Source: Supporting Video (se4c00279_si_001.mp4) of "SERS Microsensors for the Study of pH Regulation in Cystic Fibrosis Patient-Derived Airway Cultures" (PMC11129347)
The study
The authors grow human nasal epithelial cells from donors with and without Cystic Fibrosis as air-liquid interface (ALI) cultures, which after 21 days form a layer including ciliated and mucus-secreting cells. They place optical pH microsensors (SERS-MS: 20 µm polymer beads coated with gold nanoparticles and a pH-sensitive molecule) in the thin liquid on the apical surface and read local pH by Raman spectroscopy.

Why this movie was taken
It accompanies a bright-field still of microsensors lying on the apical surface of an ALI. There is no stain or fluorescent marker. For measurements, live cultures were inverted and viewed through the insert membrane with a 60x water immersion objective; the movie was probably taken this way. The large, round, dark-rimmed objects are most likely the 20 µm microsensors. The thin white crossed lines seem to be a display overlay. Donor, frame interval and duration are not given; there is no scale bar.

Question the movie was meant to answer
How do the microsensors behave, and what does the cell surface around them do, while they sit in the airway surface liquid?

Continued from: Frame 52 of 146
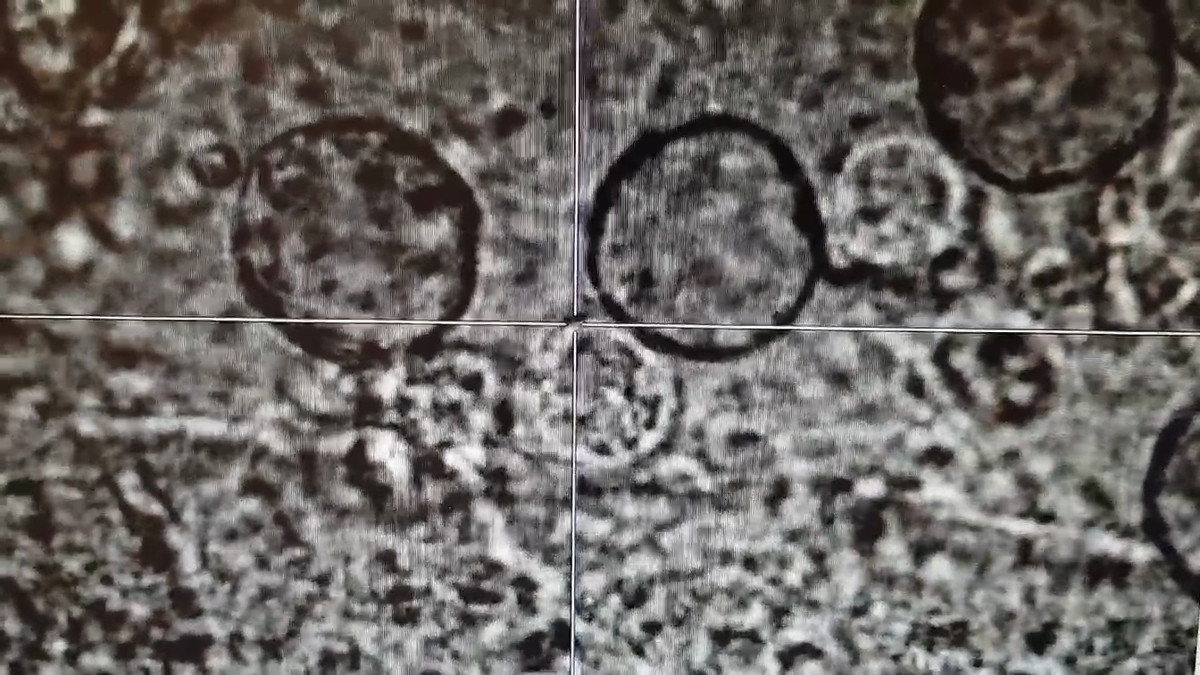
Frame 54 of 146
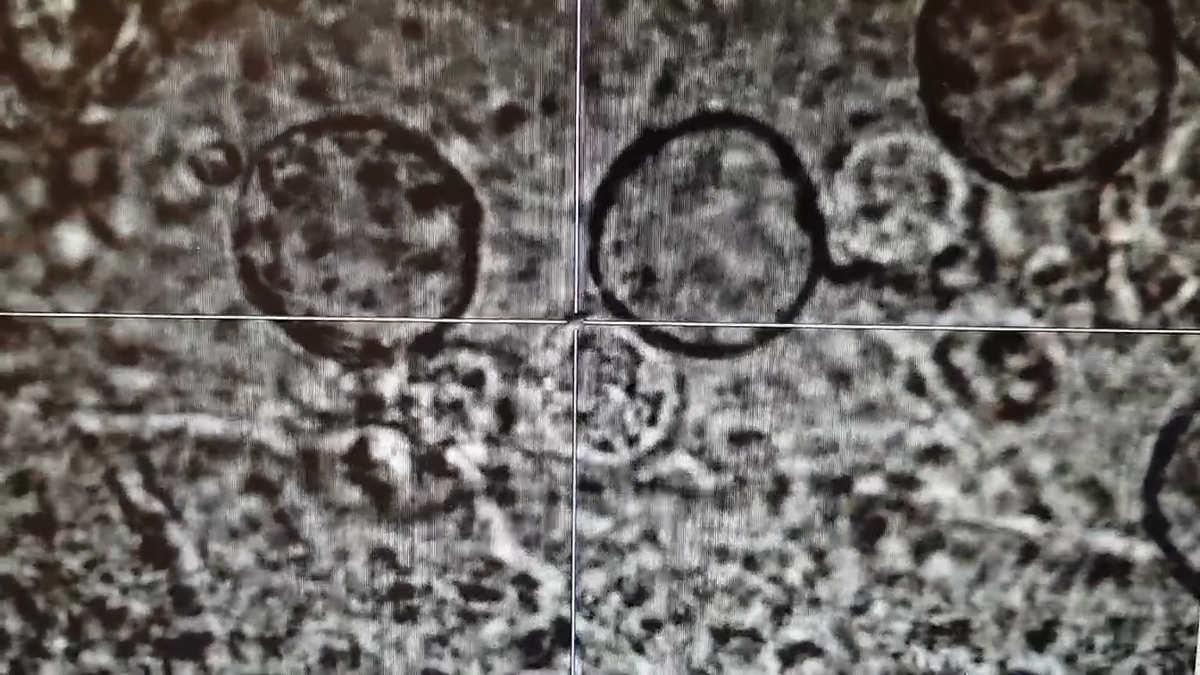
The beat goes on, though two frame steps show only a small part of it. The pale streak off the central granular body lengthens, and the bright-edged clump nears the end of its swing toward the body. Toward the edge bead, the dark clump rounds up and the pale streak begins to break, as at the same phase about 14 and 28 frames earlier. Several sites changing together is what a coordinated beat produces, and this state has come round on schedule.

The granular body's dark outer fringe strengthens again as the body rocks, while its inner grains stay in order. Nothing indicates swelling or secretion. The surface film still holds the sensors, which show no movement large enough to see.

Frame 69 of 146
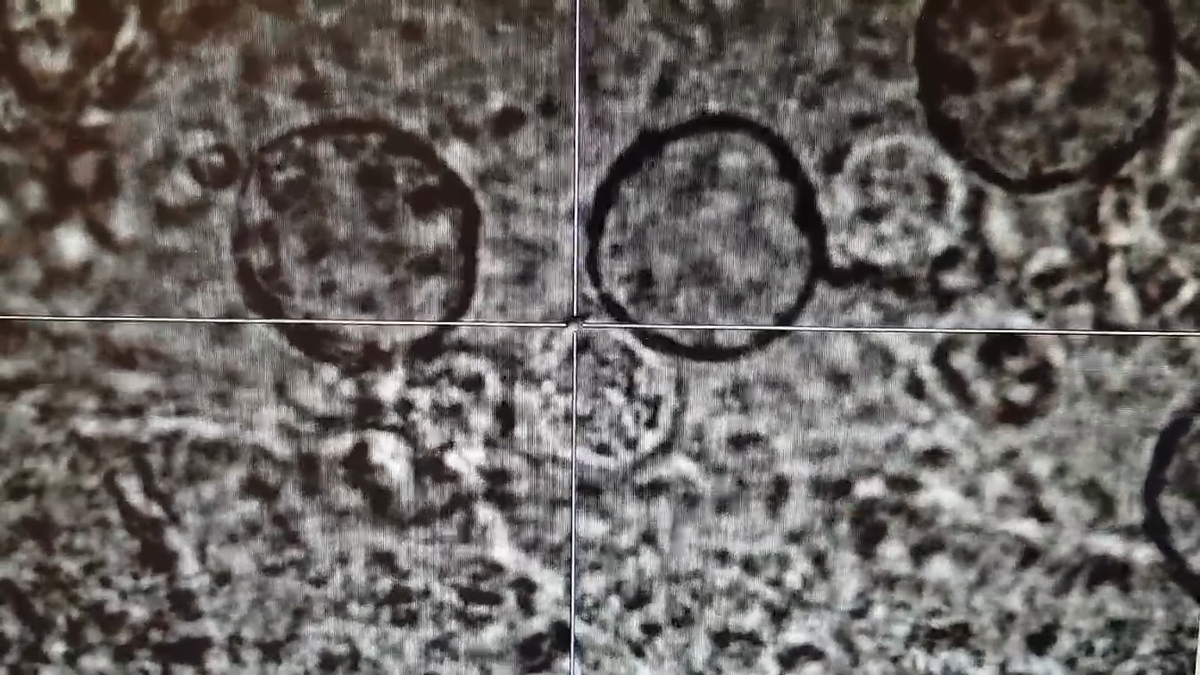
Cilia keep beating across a strip of the epithelium, and one further cycle is seen almost complete. The pale streak off the central granular body is extended at first, roughly 6 to 7 µm long and so close to the length of a cilium. It gives way to dark, roughly parallel bands and then grows out again by the end. It could be a tuft leaning over or a mucus strand moved by one. The streak and dark clump toward the edge bead sharpen midway and break up again, three or four frames ahead of it.

The bright-edged clump on the other side of the granular body is part of the beat too, swinging about 0.5 µm each way along one line. Beside the other sensor, a long pale streak cycles about every 13 frames instead of 14 and has slipped several frames against the central patch. Separate groups of ciliated cells can each keep their own rhythm; a camera or encoding fault would impose one on all.

The surface around the bead with the strand and the corner bead is almost still. That bead rocks by only about 0.1 to 0.15 µm with the beat and does not drift, so mucus or stiff contact probably absorbs most of the motion.

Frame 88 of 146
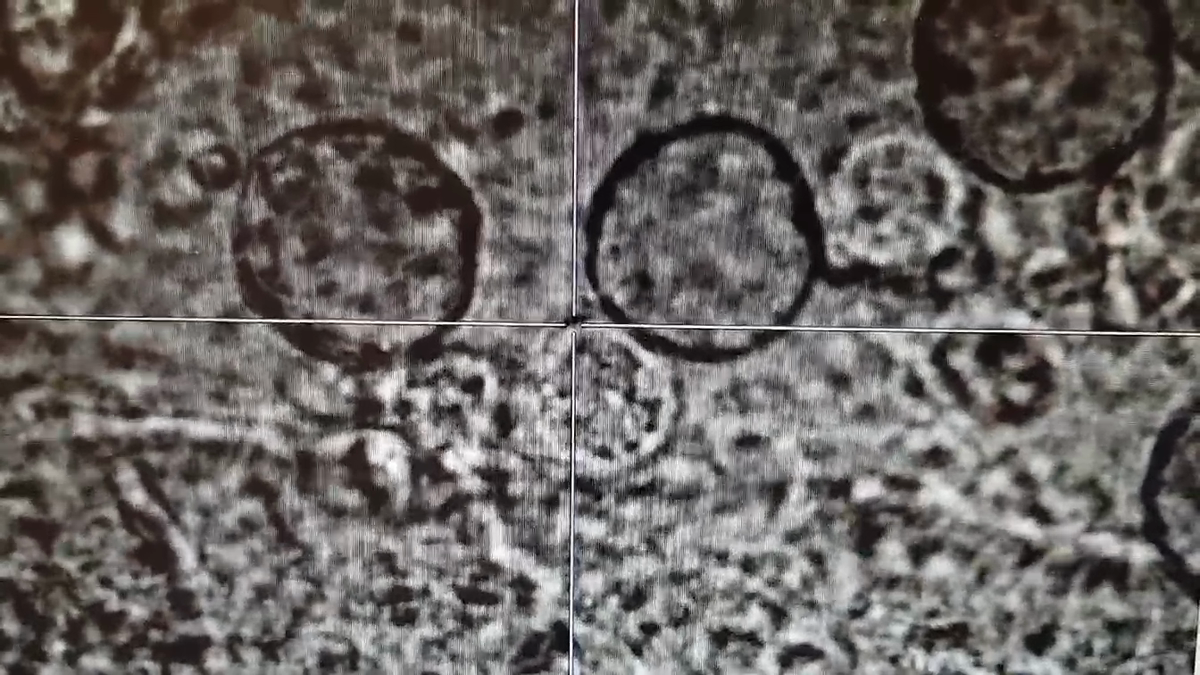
The epithelium beside the central granular body beats through another cycle and more. The curved pale streak gives way to dark bands, grows out again over about eight frames, and is yielding to bands once more by the end. The order and spacing of shapes match the cycles before, about 14 frames each, and smooth intermediate positions link them.

Toward the edge bead, the pale streak and dark clump are clearest around three frames before the central streak is fullest. That steady lead, also present in the previous cycle, suggests linked cells beating slightly out of phase, or a mucus sheet passing the movement along. The bright-edged clump on the other side of the granular body swings back and forth by about half a micrometre, and the granular body follows it by a little less than half that distance.

The sensors and strand do not drift. The bead with the strand rocks by about 0.1 µm at the same rhythm, too little to see by eye and far less than its own 20 µm, so this beat moves the film without carrying the beads away.

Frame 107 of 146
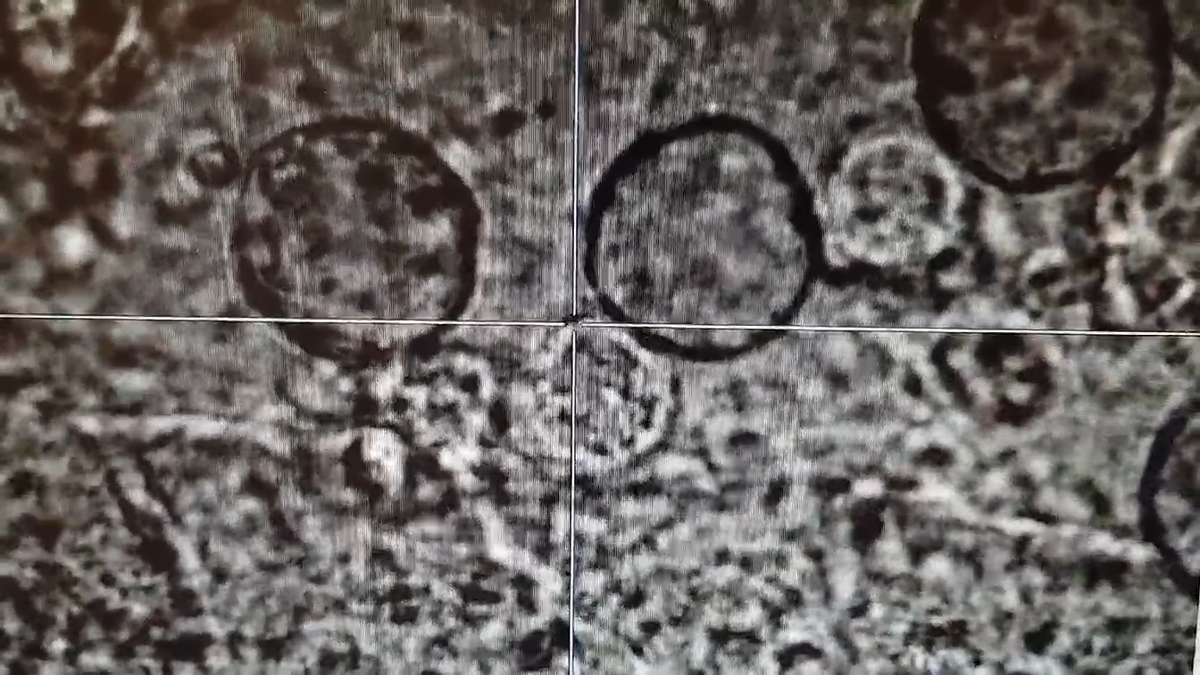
Ciliary beating goes on at the same pace beside the central granular body. Dark bands give way to the curved pale streak, bands return, and the streak is starting to grow out again by the end. Beside the edge bead, about a bead's width away, the dark clump and pale streak are clearest twice, each time about three frames ahead of the fullest central streak. This fixed lead over several cycles supports coordination between the two sites, through the cilia themselves or through shared mucus.

The long streak beside the other sensor keeps its slightly faster rhythm. It has gained almost a whole cycle on the central patch since early in the movie, so coordination is local rather than field-wide. Intermediate shapes make it unlikely that a much faster stroke is being aliased, but the rate in beats per second still depends on the unknown frame interval.

The bright-edged clump keeps swinging by about half a micrometre. The sensors and strand stay put except for faint rocking with the beat, and nothing is carried away.

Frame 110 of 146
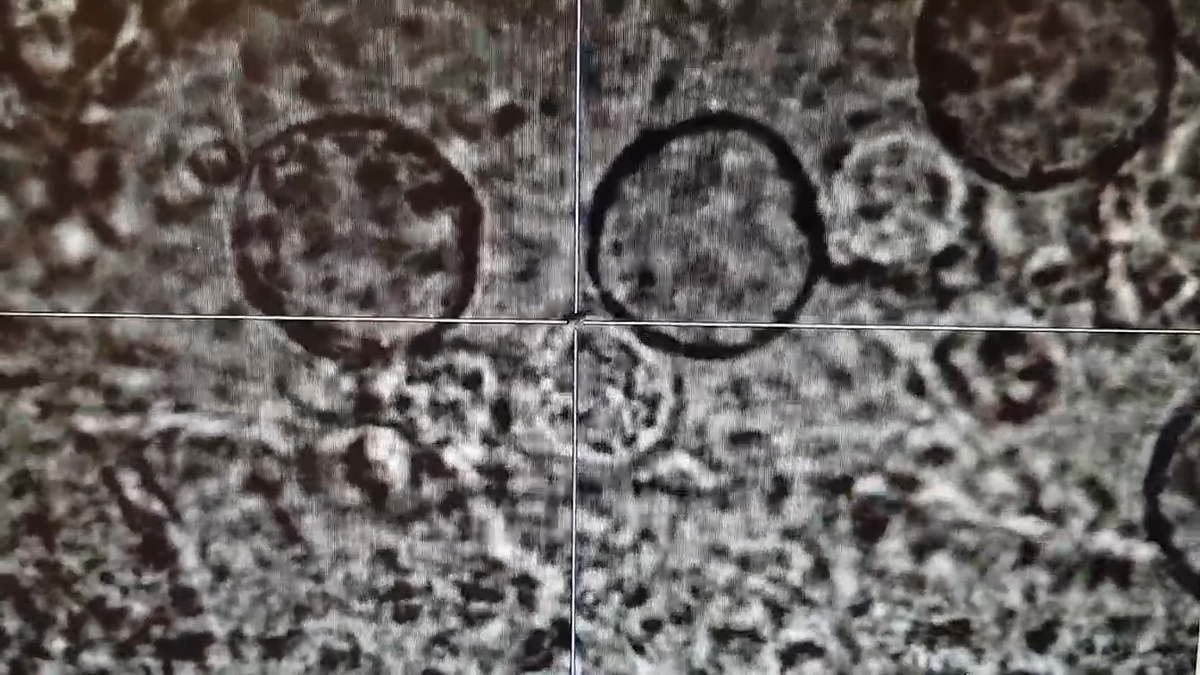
The beat continues through part of a stroke. The curved pale streak off the central granular body lengthens over these steps, and the bright-edged clump moves about 0.15 µm toward the body after its last turn. Beside the edge bead, the pale streak loses continuity and the dark clump's lower edge blurs, because that site runs about three frames ahead and is already past its peak. One site strengthening while the other weakens is therefore what the established lead predicts, not a sign that they are unconnected.

The surface film holds the sensors, strand and granular bodies in their arrangement. The dark, ring-like body keeps its form, with no sign of swelling, secretion or clearance.

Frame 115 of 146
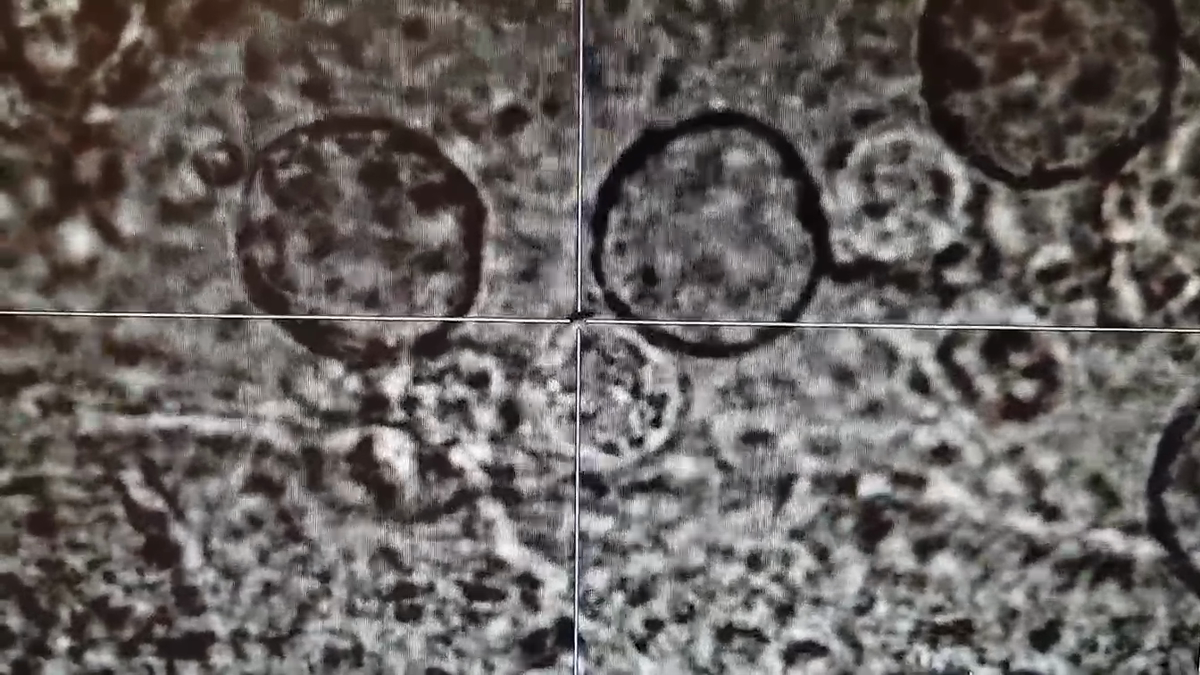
The cilia-driven patch beside the central granular body passes its fullest extension and turns. The curved pale streak is complete for the first two steps, curls round a smooth grey area for a frame, and then fades into dark, gently curved bands. The same curl appeared near frame 24, so it is probably one posture of the tuft or mucus strand as it swings, although compression exaggerates its smoothness. The bright-edged clump reaches the end of its swing toward the body, about 0.25 µm beyond its starting point here, and turns back one frame after the curl.

Toward the edge bead, the dark clump is rounded and its pale streak stays broken, while the long pale streak beside the other sensor becomes more continuous. Sites at different phases argue for separate groups of cilia rather than one uniform loss of detail.

The sensors stay in place, with rocking of only about 0.1 µm, so the beat does not clear them from the patch they sample.

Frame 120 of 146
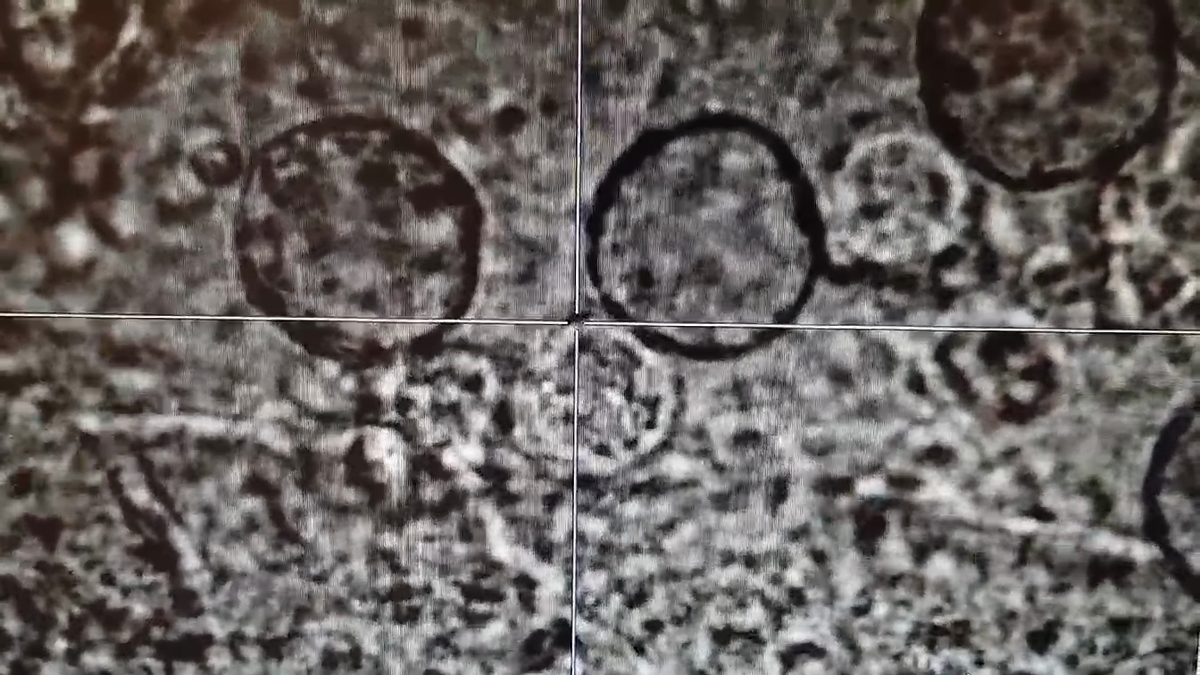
The patch beside the central granular body is in the return half of its beat. Dark, gently curved bands occupy the place of the pale streak throughout, while the bright-edged clump swings about 0.4 µm away from the granular body. The granular body follows the same way by about 0.25 µm as a unit, its rim and inner grains unchanged. The absence of the pale streak is simply this phase, as in each earlier cycle.

Beside the edge bead, the pale streak re-forms over the last few frames as a thin, continuous line. It does so before the central streak returns, keeping the same lead as in earlier cycles.

The sensors and strand keep their spacing, so mucus or cell contact probably still holds them against the movement, with no visible clearance.

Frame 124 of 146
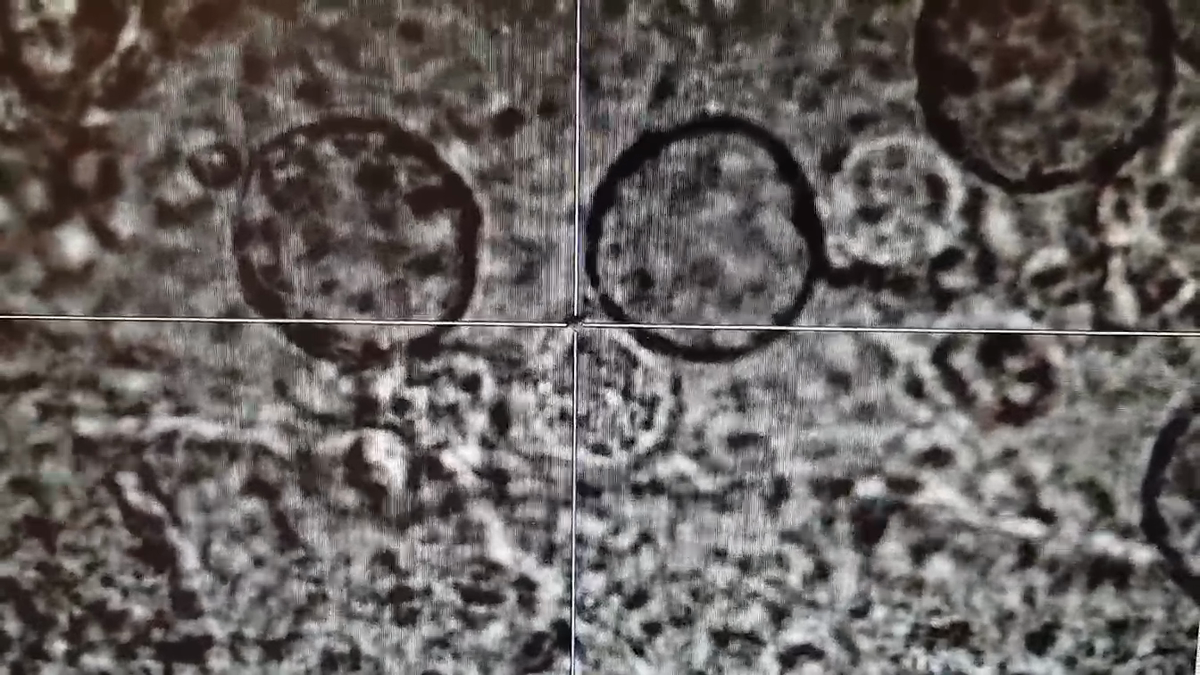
The beat beside the central granular body turns outward again. A pale patch off the body's outer flank brightens and joins into the curved streak over two or three frames, with a dark line along its edge. The streak builds up in place from existing material, which fits an anchored tuft or mucus strand tilting back rather than new mucus arriving. The bright-edged clump rests at the far end of its swing and then starts back toward the body, as in previous cycles.

At the last step the pale streak beside the edge bead breaks short of the bead and the dark clump there changes outline. That site again passes its peak about three frames before the central one. Fine detail elsewhere also softens at this step, part of which may be encoding.

The sensors and strand keep their spacing, with no visible clearance.

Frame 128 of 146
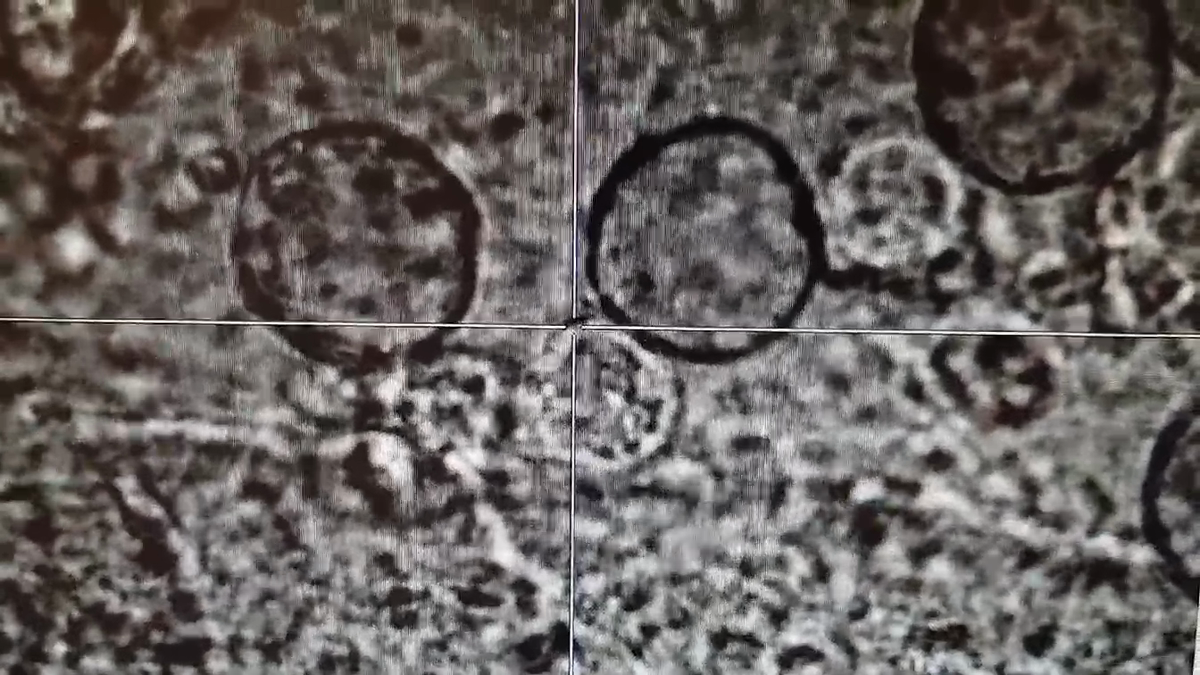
The beat swings the central granular body and its neighbours together. The body shifts about 0.25 µm toward the edge bead and the bright-edged clump about 0.3 µm the same way, so both rest on, or are joined to, moving cells. Inside the body a short pale line among the dark grains is clearer than a few frames ago, but the same line was already there at the start of the movie. Its clarity varies with the screen striping and compression, so it is not granule movement or secretion. The rim neither swells nor opens.

The curved pale streak stays fully extended for three frames and dulls at the end, the start of the usual turn. Toward the edge bead, the pale streak is broken and diffuse, again ahead of the central site.

The sensors and strand keep their spacing, so the beads still sample the same patch without visible clearance.

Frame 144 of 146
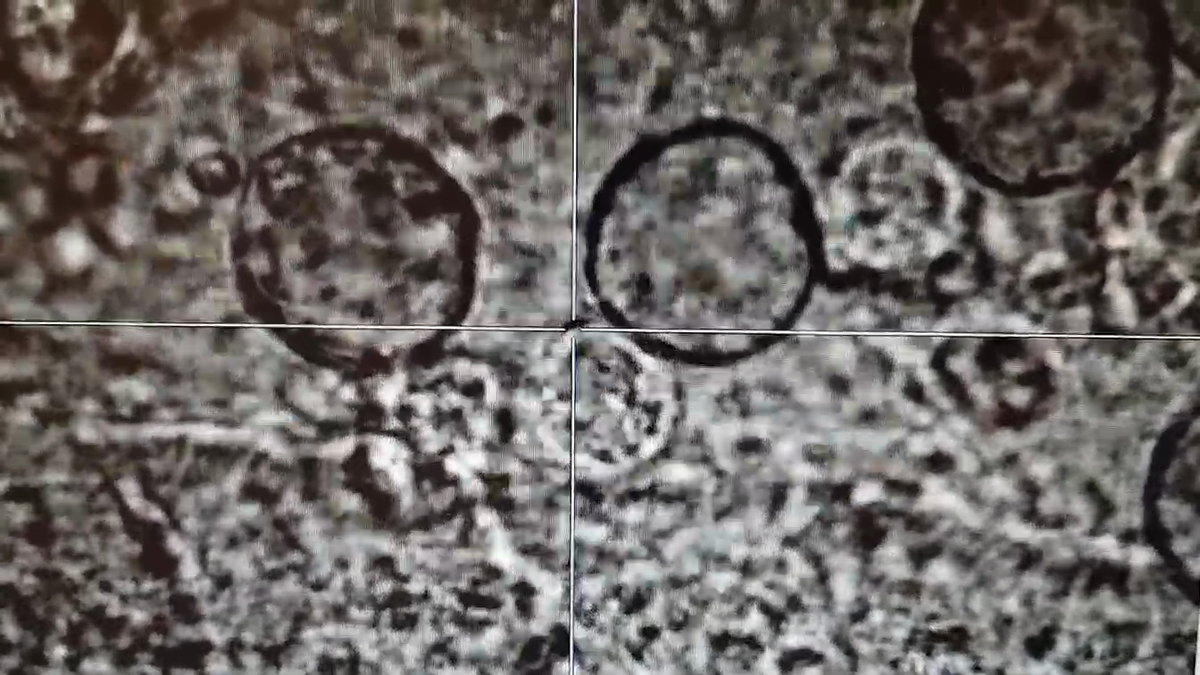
Cilia beside the central granular body beat through one more full cycle. The pale streak gives way to dark, short bands, re-forms midway and lasts for several frames, then begins to shorten. The bright-edged clump swings about 0.7 µm away from the granular body and back again, its widest excursion so far, and the granular body follows by about 0.4 µm. Swings in the first cycle were about half as wide. The earliest frames are softer, so a real strengthening of the beat is possible but not certain. Beside the edge bead the pale streak peaks about three frames before the central one, as in earlier cycles.

Two frames before the end, fine texture turns smooth and blocky across the whole field, including inside the solid beads. That step is re-encoding and carries no biology.

The granular body's rim stays closed and the pale line inside it is unchanged. The sensors, strand and granular bodies return to the same places after every swing, probably held by mucus or cell contact, so each bead still samples its own patch, with no visible clearance.

